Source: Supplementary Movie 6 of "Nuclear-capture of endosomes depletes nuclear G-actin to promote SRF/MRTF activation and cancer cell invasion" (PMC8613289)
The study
The authors work on human H1299 cancer cells treated with hepatocyte growth factor (HGF), which activates the receptor MET. They study where another receptor, EphA2, travels in the cell and how this relates to actin and gene expression.

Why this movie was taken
It is one of three comparable movies (4, wild-type EphA2; 5, an EphA2 mutant; 6, wild-type EphA2 plus an siRNA against RhoG, a small GTPase previously linked to EphA2 and actin). A live cell expresses wild-type EphA2-GFP (green, the receptor) and mCherry-Lifeact (red, filamentous actin). Single panel, Airyscan confocal, deconvolved. HGF (10 ng/ml) is added at the start; the methods give one image per minute for 40 min, and the file has 40 frames. No clock or scale bar is visible in the first and last frames. In the first frame, labels name the siRNA and the two colours, and a white dotted line is drawn beside the word 'nucleus'; these are absent from the last frame, where the cell is also framed differently. Any arrows are author annotations.

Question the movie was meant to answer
In a cell treated with RhoG siRNA, how do the EphA2 and F-actin signals, near the nucleus and elsewhere, behave over time after HGF?

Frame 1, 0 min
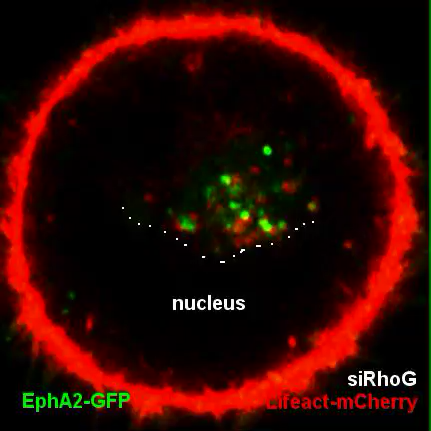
EphA2 is a receptor tyrosine kinase that moves between the plasma membrane and endosomes. In H1299 cells, HGF is known to leave EphA2 endocytosis unchanged but to slow its recycling, so EphA2 builds up inside the cell [PMC5355957]. Actin takes part in such traffic: branched filaments help vesicles bud, sort cargo and move. RhoG, which cycles between GDP- and GTP-bound forms, has been linked to EphA2 and promotes actin remodelling, partly through ELMO–DOCK and Rac. The siRNA should lower RhoG, so the experiment asks whether EphA2 and F-actin near the nucleus still respond to HGF without normal RhoG levels.

At HGF addition, the cell is round in this section, its F-actin concentrated in a thick, continuous cortex bearing short, fine protrusions. A plane through the nucleus would miss a lamellipodium lying flat on the substrate. EphA2 already sits mostly in discrete puncta, probably endosomes or Golgi-associated carriers, gathered in a faint haze beside the nucleus where its outlined border curves inward. A weak EphA2 rim and fringe also mark the cell surface, partly outside the Lifeact band. Small Lifeact spots intermingle with the puncta and some overlap, consistent with actin patches on vesicles, although mCherry accumulating in lysosomes could look similar. This juxtanuclear pool therefore precedes any HGF response.

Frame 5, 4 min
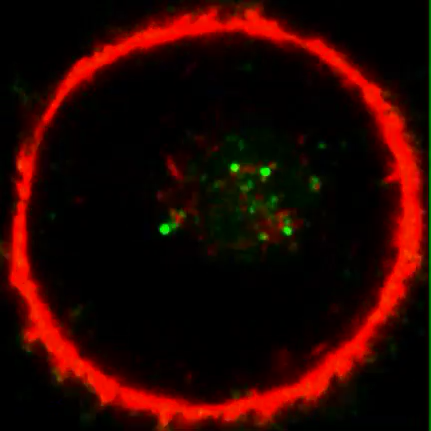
The EphA2 compartments keep trafficking locally beside the nucleus, and this pool weakens rather than grows during the first four minutes of HGF, its in-plane EphA2 signal falling by roughly 40%. Individual puncta change neighbours from one minute to the next, too fast to follow each one reliably, yet the group stays in the same juxtanuclear region. A few bright puncta stand out above weaker ones and a diffuse haze, as they already did at 0–3 min, so they are not new products of HGF. Carriers leaving the thin focal plane could explain the dimming. Isolated EphA2 spots appear briefly in the peripheral cytoplasm and near the cortex, consistent with mobile carriers, but their direction cannot be read at this sampling.

Lifeact spots still lie against several EphA2 puncta. A faint Lifeact arc borders the pool at 2–3 min, and a short rod lies beside a smaller satellite group at 4 min, but no larger perinuclear actin structure lasts. The cortex remains continuous and is thinner than at the start, while its fine protrusions turn over. The cell has not polarised in this section; whether RhoG loss explains this needs the control movie.

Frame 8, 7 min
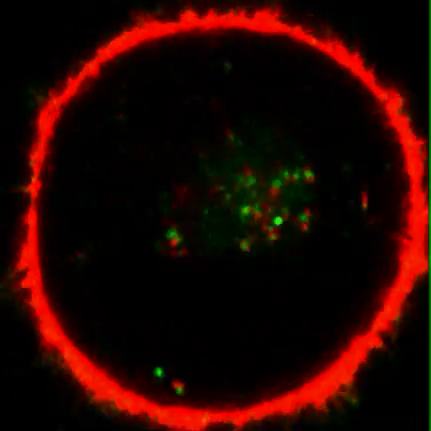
The EphA2 pool beside the nucleus keeps its place while its carriers keep exchanging, but its in-plane signal stays at about half the starting level at 6–7 min, so there is no HGF-driven accumulation yet. The main group and the smaller satellite cluster both stay put, so something probably anchors them locally, perhaps microtubules around the centrosome. Only one or so very bright punctum stands out in each minute, at varying places, which favours vesicles moving through focus over lasting fusion.

EphA2 carriers also visit the periphery. By 7 min two spots lie just inside the cortex, one with adjoining Lifeact, and a short, Lifeact-rich streak with some EphA2 signal lies near another stretch of cortex. Actin-coated vesicles or tubules could produce this pairing, but so could movement between channel exposures. None can be traced inward, so fresh endocytosis is unproven. The cortex remains closed, its fine protrusions turn over, and no broad protrusion appears in this plane.

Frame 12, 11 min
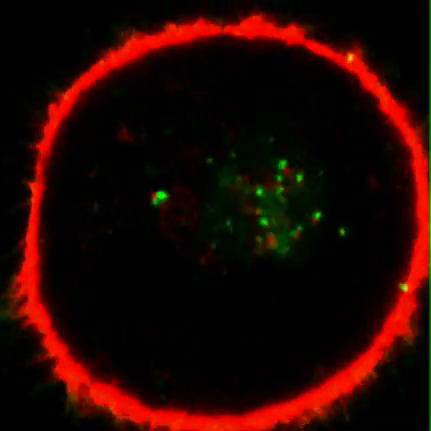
EphA2 carriers keep exchanging between the juxtanuclear region and the periphery. The pool's signal recovers to nearly its starting level by 8–9 min, then eases again by 11 min, so it rebounds without net accumulation; carriers returning to the focal plane would look the same. One very bright EphA2 compartment stands out at 9 min but does not persist, again more consistent with passage through focus than with lasting fusion.

At the periphery, the paired EphA2 spots seen at 7 min fade by 9 min, leaving only Lifeact signal there, and the actin-rich streak is gone by 10 min. A new EphA2 spot then sits against the inner cortex at 10 and 11 min, and another overlaps the cortex elsewhere at 11 min. These could be vesicles forming, docking or held in cortical actin; their direction is unresolved.

The satellite EphA2 group thins by 9 min, and a bright cluster lies at a different site by 10–11 min, so my suggestion that it was anchored looks too strong. Lifeact spots remain scattered among the carriers, and by 11 min a faint, broad Lifeact ring or curl lies beside that bright cluster, too weak to call a perinuclear actin structure. The cell stays round, with no broad protrusion in this plane.

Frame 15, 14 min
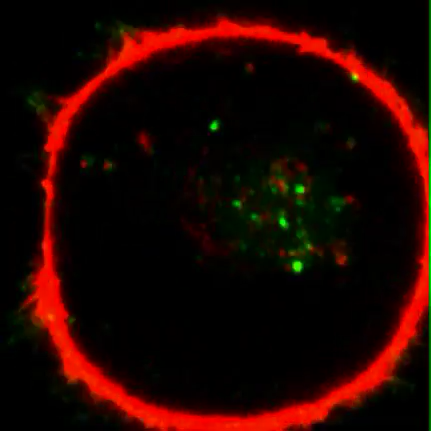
The EphA2 pool beside the nucleus remains dynamic without growing beyond its starting level. Its puncta spread out at 13 min and a different one dominates at 14 min, while the bright cluster outside the main group weakens by 12 min and is not maintained. The whole cell shifts, so the group's displacement is not evidence of directed transport.

Most peripheral carriers still turn over quickly. The EphA2 spot overlapping the cortex at 11 min is still there at 12 min and gone at 13 min. An EphA2–Lifeact pair on another side near the cortex at 12 min is gone a minute later, and two other small pairs lie in the outer cytoplasm at 14 min. Repeated pairing makes actin-associated carriers plausible, though none can be followed toward the nucleus. EphA2 in fine protrusions beyond the cortex is especially clear at 12–14 min, confirming a surface pool.

Among the juxtanuclear carriers, Lifeact forms faint arcs and a small ring-like patch at 14 min, possibly actin around vesicles, but not yet a sustained perinuclear structure. One stretch of cortex, farthest from the EphA2 pool, begins to thin locally by 14 min. No broad protrusion is seen in this plane.

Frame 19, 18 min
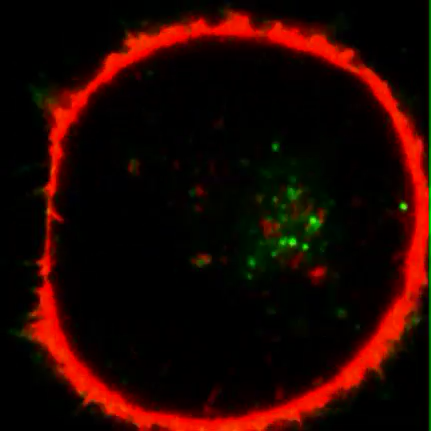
The juxtanuclear EphA2 carriers now occupy a tighter area. The group is still broad at 15 min, but from 16 to 18 min most bright puncta lie in one compact cluster, about half as wide, while the scattered ones toward the cell centre thin out. Clustering around the centrosome by microtubule motors could do this, but a change of focal plane could too, and the signal does not rise above its earlier level, so I would not call it HGF-driven accumulation.

Lifeact patches lie among and beside these puncta, brightest at 18 min, but the ring-like patch of 14 min does not persist. A mixed EphA2–Lifeact cluster between the main group and the cortex at 16 min has largely gone a minute later, and a new EphA2 spot sits just inside the cortex at 18 min.

The cortex changes more: the side that began thinning loses Lifeact sharply at 17 min and straightens, with small EphA2 spots on its membrane, and short Lifeact strands project inward at 17–18 min. This suggests continuing cortical actin turnover despite the RhoG siRNA, though focus may contribute. No broad protrusion has formed in this plane.

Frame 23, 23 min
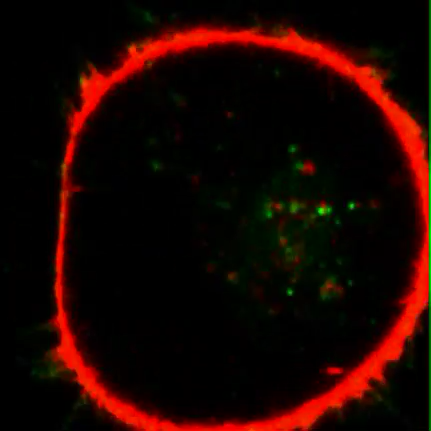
The juxtanuclear EphA2 carriers disperse again: they stay fairly compact through 22 min, then spread into a looser group at 23 min, with nearly half of the in-plane signal lost within that minute. A change this abrupt suggests the pool partly leaving focus. The tightening I noted at 18 min was therefore transient, and there is still no net accumulation. Lifeact patches remain interspersed, with an EphA2–Lifeact cluster on the cortical side of the group from 21 min, but no lasting perinuclear actin structure forms.

An EphA2 spot just inside the cortex at 18 min is followed by bright spots deeper from 19 to 22 min and a weaker one nearer the main group at 23 min. One carrier moving inward haltingly could explain this, but the 21 min spot lies back toward the cortex from the 19 min one, and a second spot at 22 min makes identity uncertain.

The thin side of the cortex flattens further and loses most of its fine protrusions. A neighbouring unlabelled cell pressing there could do this, as could lower local actin assembly. Inward Lifeact strands there curl, shorten or appear detached from minute to minute, with little EphA2, and a detached strand also lies inside the thick cortex at 23 min. They are probably short bundles or actin-lined membrane folds, so local actin remodelling continues despite the RhoG siRNA.

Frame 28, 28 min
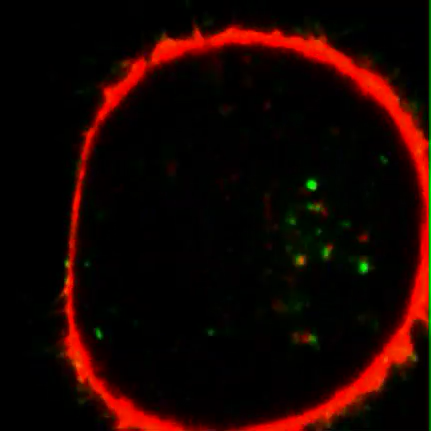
The juxtanuclear EphA2 pool becomes sparser. Many small puncta in a diffuse haze at 24–25 min dim sharply by 26 min, and by 28 min a few bright, separate compartments remain with little haze and only part of the signal regained. EphA2 along the cortex does not dim in step, so bleaching alone is unlikely; a focal shift is the simplest reading, though fusion of small endosomes could contribute. Most of these compartments have Lifeact beside or overlapping them, without a joined actin structure.

One EphA2–Lifeact pair far from the main group stays in nearly the same place from 24 to 26 min, then fades. Its persistence makes a slow, actin-associated carrier more plausible than chance pairing. Along the thin cortex, EphA2 spots lie on the membrane side at 26–28 min, again supporting a surface pool. A spot just inside the cortex nearby is seen at 25, 26 and 28 min, but shows no clear inward run.

Inward Lifeact strands project from the thicker cortex facing the EphA2 pool and disappear by 27 min. There, at 28 min, the cortex pushes out a blunt, actin-rich bulge with a little EphA2 at its edge, beginning to curve round a gap. It resembles a small ruffle, so outward actin-driven protrusion still occurs locally despite the RhoG siRNA.

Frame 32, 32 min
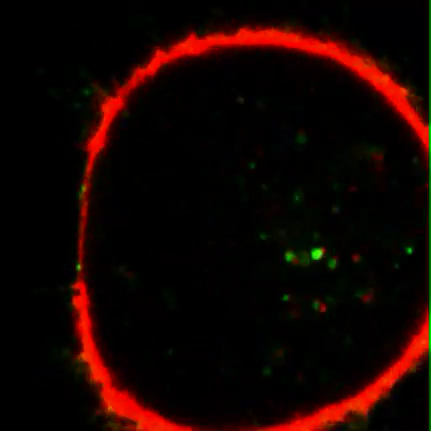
The juxtanuclear EphA2 pool keeps rearranging without clear net accumulation. The few bright compartments of 28 min give way to many small, dim puncta at 29 min, then brighter ones dominate again from 30 min. This weakens my fusion suggestion and favours carriers moving through focus.

Some EphA2–Lifeact assemblies seem to last longer than the single puncta. A mixed cluster on the cortical side appears in every minute, shifting slightly toward the main group, and another bright pair is present at 30 and 31 min, with similar compartments nearby at 32 min. If these are the same structures, actin is probably associated with slow endosomes, although no joined perinuclear network forms.

The actin-rich bulge of 28 min arches further round its gap at 29 min, then sinks back by 30–32 min, so this small ruffle was brief. A bright EphA2 spot inside the thin cortex at 31 min is gone at 32 min. That stretch's weakest part now holds about half the Lifeact it had at 28 min, bounded by thicker shoulders, with EphA2 spots along its membrane. Cortical actin is probably being redistributed or locally lost, but no bleb follows.

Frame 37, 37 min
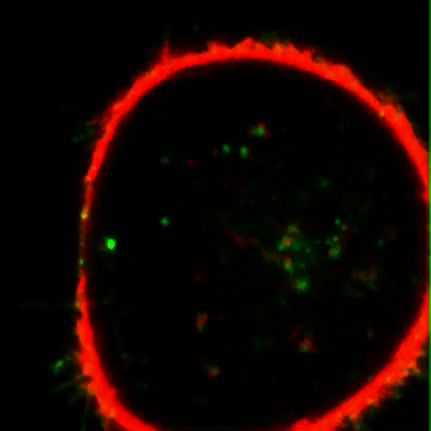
EphA2 carriers regroup into a looser, hazier juxtanuclear cluster by 36–37 min, after only a few bright puncta at 33 min. The pool's signal is highest near 35 min and still well below the first minutes, so this is not convincing HGF-driven accumulation.

An EphA2 compartment with Lifeact beside it occupies nearly the same place beside the main group from 33 to 37 min, while brighter ones around it come and go. Other mixed EphA2–Lifeact compartments keep similar places at 35–37 min. This strengthens the case for slow endosomes with associated actin, though lysosomal mCherry remains possible. A faint Lifeact streak reaches the main group at 37 min, too brief to call a perinuclear structure.

A bright EphA2 spot abuts the thin cortex at 36 min, and one lies deeper and farther along it at 37 min. Inward movement of a new endosome could explain this, but so could two carriers. EphA2 still marks that thin membrane, whose weakest part has lost still more Lifeact at 37 min, the largest gap so far. Elsewhere, long inward Lifeact strands come and go at 33–35 min, so cortical actin remains dynamic, with no broad protrusion in this plane.

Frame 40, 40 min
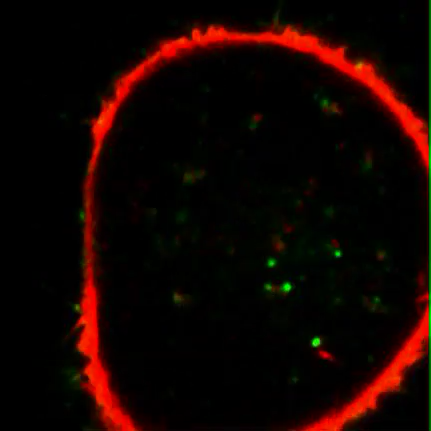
The juxtanuclear EphA2 pool ends the movie dispersed: the hazy cluster of 37 min resolves into a few bright compartments at 38 min, then fewer, widely spaced ones by 40 min. The Lifeact streak that reached it is gone by 38 min.

The best candidate for inward traffic comes last. A bright EphA2 spot and a separate Lifeact streak near the cortex at 39 min are followed at 40 min by a similar pair deeper inside, the spot having moved about a seventh of the cell's diameter and the streak now on its cortical side. An actin tail pushing a vesicle could look like this, but the streak shifts only about half as far as the spot, and one interval cannot exclude unrelated structures. The spot beside the thin cortex at 37 min dims without a clear inward run.

The gap in the thin cortex, widest at 37–38 min, fills in at 39–40 min, so that loss was reversible. The whole side still carries only about half the Lifeact it had before it thinned, and focus may contribute.

Over 40 min, this cell shows active traffic and cortical turnover, but no sustained perinuclear EphA2 or F-actin gain. A RhoG requirement is compatible with that, but establishing it needs the control cells.

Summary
EphA2 moves between plasma membrane and endosomes, while F-actin supports the cortex and, in other systems, vesicle budding and movement. At HGF addition, this RhoG siRNA-treated cell was round in section, with a thick actin cortex, EphA2 at its surface and an EphA2 pool already beside the nucleus. The pool's signal halved by 6–7 min, rebounded by 9 min without exceeding its start, tightened at 16–22 min, loosened by 23 min and became sparse by 28 min. It partly regrouped at 35–37 min, then ended as a few scattered compartments, many with adjoining Lifeact. Its steps were abrupt and cortical EphA2 did not fall with it, so focal change is a likelier main cause than bleaching.

Cortical actin kept remodelling. One side thinned from about 14 min, flattened and weakened sharply at 17 min, and lost its fine protrusions; its gap was widest at 37–38 min and filled in by 39–40 min, leaving that side at about half its earlier Lifeact. Inward actin strands came and went, and one small ruffle-like bulge rose and sank at 27–32 min. The cell shifted, and part of its cortex lay beyond the view from about 11 min.

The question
After HGF, juxtanuclear EphA2 fluctuated without sustained accumulation and ended sparser than it began (compare 0, 18, 32 and 40 min). F-actin remained mainly cortical; near the nucleus it appeared only as spots and brief, faint arcs, rings or streaks (2–4, 11–14, 37 min). Elsewhere, EphA2 carriers came and went near the cortex, without proven inward transport.

In Movie 4, without the siRNA, the pool stays tightly grouped to 40 min and strong Lifeact clouds appear among its EphA2 vesicles at about 11–14 min, where the authors place arrows. No such cloud or arrow appears here. From the first to the last eight frames, pool EphA2 falls to roughly 40–45% in both cells, but pool Lifeact falls to under a tenth here against about 60% in Movie 4. That fits RhoG supporting actin assembly near EphA2, rather than EphA2's presence there. It remains one cell per condition, in one plane, with differing shape and image display and no knockdown shown; control siRNA, rescue and many quantified cells are needed.

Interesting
1. EphA2 compartments often carry Lifeact on one side (18, 32, 40 min), and one spot has a streak behind it at 40 min. Actin may sort cargo or propel vesicles despite RhoG siRNA. Confidence is low to moderate: the offset direction varies between frames, which argues against fixed misregistration, but movement between exposures remains possible. Test with simultaneous fast imaging, endosome and lysosome markers, and Arp2/3 inhibition.

2. One cortical stretch flattens, smooths and loses Lifeact without a visible bleb, then partly refills (14–40 min). Contact with an unlabelled neighbour, local tension or actin turnover may explain it. I am fairly sure of the thinning, unsure of its cause. Test with transmitted light, z-stacks, a membrane marker, myosin II imaging, and no-HGF and control-siRNA cells.

3. EphA2 marks the cell surface and fine protrusions from the start, most clearly at 12–14 min, and spots outside the cortex (14, 18, 32 min) may be protrusions cut in section or shed vesicles. Confidence is good for protrusions, low for shedding. Test with surface antibody labelling and a membrane dye.

